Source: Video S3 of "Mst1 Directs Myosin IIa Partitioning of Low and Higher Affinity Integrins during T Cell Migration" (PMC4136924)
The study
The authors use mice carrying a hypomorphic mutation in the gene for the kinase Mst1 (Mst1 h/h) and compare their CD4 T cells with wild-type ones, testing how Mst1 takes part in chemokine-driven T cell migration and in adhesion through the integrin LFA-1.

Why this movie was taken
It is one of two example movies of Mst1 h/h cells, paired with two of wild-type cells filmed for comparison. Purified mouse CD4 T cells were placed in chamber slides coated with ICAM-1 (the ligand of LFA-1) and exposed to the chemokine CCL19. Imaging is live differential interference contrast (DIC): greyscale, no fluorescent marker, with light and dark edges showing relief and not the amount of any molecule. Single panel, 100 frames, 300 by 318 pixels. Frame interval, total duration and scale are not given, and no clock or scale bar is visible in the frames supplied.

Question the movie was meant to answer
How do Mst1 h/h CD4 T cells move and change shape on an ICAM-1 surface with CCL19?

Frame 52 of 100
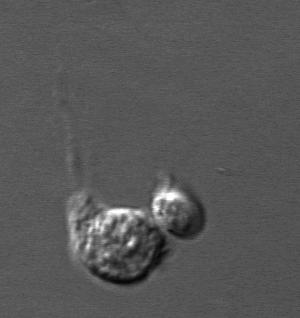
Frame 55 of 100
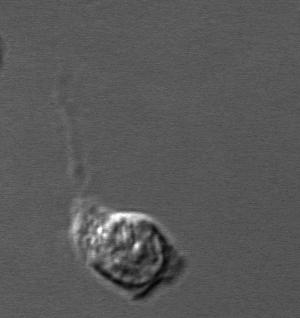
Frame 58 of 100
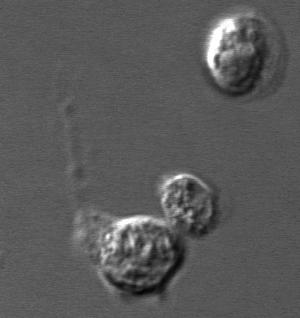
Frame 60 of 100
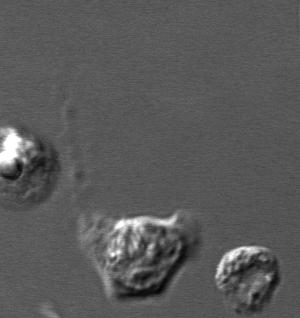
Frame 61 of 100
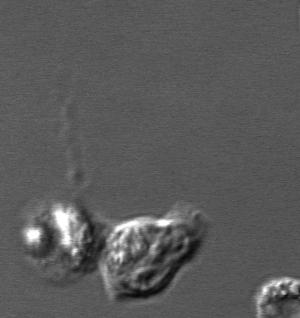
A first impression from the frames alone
Discrete stationary beads appear in the trail, each clearest when new. Seen: one bead sharpens on the near part of the fibres around frames 54-63 and then becomes less distinct; another is clear near the turn around 83-85; a patch appears just behind the tail by 88 and stays as the rear withdraws. They stay in place while the cell moves. The two later spots lie near places where the uropod lingered (about 63-68 and 74-80); the first does not, because the uropod crossed that site fairly steadily. Established in other systems: membrane tubes can pearl when tension changes, migrating cells can leave migrasomes on retraction fibres, and T cells can shed LFA-1-containing membrane. Inference: the beads could record rear pauses, or could be pearling with a spacing set by tube mechanics.

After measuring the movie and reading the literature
Beads move along a T cell's trailing fibres
As a mutant T cell crawls, the thin fibres left behind it carry small beads, and three of the five followed shift along the fibre, two of them also backwards, so they do not simply mark where the cell's rear paused.

Two tests went against attractive readings and come first. Beads do not stay where they form, as the first reader thought, in three of the five spots followed. And bead motion does not follow rear advance, as I first proposed: bead 2 moved forward while the rear nearly paused and backward when it resumed (step correlation about -0.5), and bead 1 was no slower when the rear was slower. Composition, tension and genotype dependence could not be tested in DIC movies.

The movie shows one Mst1 h/h CD4 T cell crawling on ICAM-1, leaving thin retraction fibres. Beads on them are real: short-window medians show compact spots, the clearest gives a single-frame response of about 11-14 against a background maximum of 5, and parallel sham paths lack the beaded profile.

A kymograph along the curved trail shows bead 1 moving toward the cell by about 14 px in frames 52-68. Two other features on the same trail have slopes near zero in those frames, so drift is excluded. Bead 2 goes about 8 px forward, 3 px back, then forward again before settling near arc 180. A weaker upper bead goes 7 px forward and 5 px back. The patch from frame 88 and the spot at arc 133 stay in place. That last spot strengthens late, far behind the rear, against 'clearest when new'.

The pause-record idea is therefore not supported. Only the patch could still be a local deposit. Even pearling spacing is not shown either; gaps run from 15 to 35 px.

In the other mutant movie, S4, one node moves 44 px in nine frames with debris nearly still, always forward and at about half the distance of the rear. Wild-type S1 and S2 show fibres but no beads by eye; trails there are too short to call this an absence.

The best reading, inferred, is mobile membrane swellings, some later fixed. The main rival is a moving junction between paired fibres, which DIC cannot rule out.

The source paper cites these movies for long uropods only, and Figures 2-4 do not show the beads. Moving puncta on retraction fibres that coalesce into swellings are already published in other cells (PMC9950420), and calpain-inhibited T cells leave trails of LFA-1 clusters on ICAM-1 (PMC2994845). What remains new is the setting: three moving spots in one unlabelled T cell, plus one node in another. Membrane and tetraspanin labels with faster imaging in both genotypes would decide it.

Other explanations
(1) Moving Y-junction, zipping or crossing of two fibres seen as a node: about 0.25. Forks and paired fibres are visible, and this also allows two-way motion; the S4 node fits it well. Against: bead 1 looks compact and round. Not excluded.
(2) Static deposits recording rear pauses: about 0.05 for the set. Three of five move; bead 1 crossed its sites during steady rear motion; the bead that ends near arc 180, where the rear paused, came there later. It stays possible for the patch.
(3) Passive pull or elastic stretch by the advancing rear: about 0.05. Bead 1 alone would allow it, but bead 2 went forward during the rear pause and backward when the rear resumed (step correlation -0.46 to -0.57, overlapping steps so P values are not reliable), and bead 1 is not slower in the bins when the rear is slower.
(4) Debris caught on fibres: about 0.03; loose material passes in frames 49-62.
(5) Noise, drift or focus: about 0.02; fixed features and background are steady.

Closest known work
PMC9950420 (opened, passages), nearest: small puncta move along retraction fibres and coalesce into swellings; after a tension jump swellings form at random places on model tubes and move. Same: moving beads, irregular positions, some later fixed. Differs: labelled membrane, other cell types, no T cells. Left as new: only the setting (a T cell on ICAM-1, unlabelled, Mst1 h/h).
PMC2994845 (opened, passages): T cells on ICAM-1 with calpain inhibited elongate and leave trails of distinct LFA-1 clusters. Differs: drug, fixed stain, no bead motion in the passages read.
PMC7806483 (opened, passages): neutrophil uropods elongate and detach as trails; no sliding beads in the passages read.
PMC10397319, PMC7617726, PMC12887596 (not opened, search abstracts only): migrasomes at tips and branch points of fibres, including in amoeboid Dictyostelium.

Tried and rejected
Coupling of bead motion to rear advance: tested and went against. Bead 1 bins: bead 1.41, 0.58, 0.71, 1.44 px/frame with rear 4.25, 4.0, 3.0, 2.67 (n = 4 bins). Bead 2 steps against rear steps: Spearman -0.49, -0.46, -0.57 at lags 2, 3, 4. All beads stationary: rejected. Tracking bead 1 back before frame 52 jumped onto the cell edge, not used. Automatic rear detectors fail early, after about frame 84, and at S4 frame 65. Profile correlation between windows did not discriminate: 0.55 on the trail, 0.78 on sham. A null in a check was contaminated by the cell. S4 node after frame 67 fell to z 3-5, not used. The patch's response in arc coordinates does not fall steadily (8.8, 10.2, 8.6 at frames 87, 91, 95), unlike the 2D track. A continuous track joining bead 1 to the arc-133 spot is possible but not established.

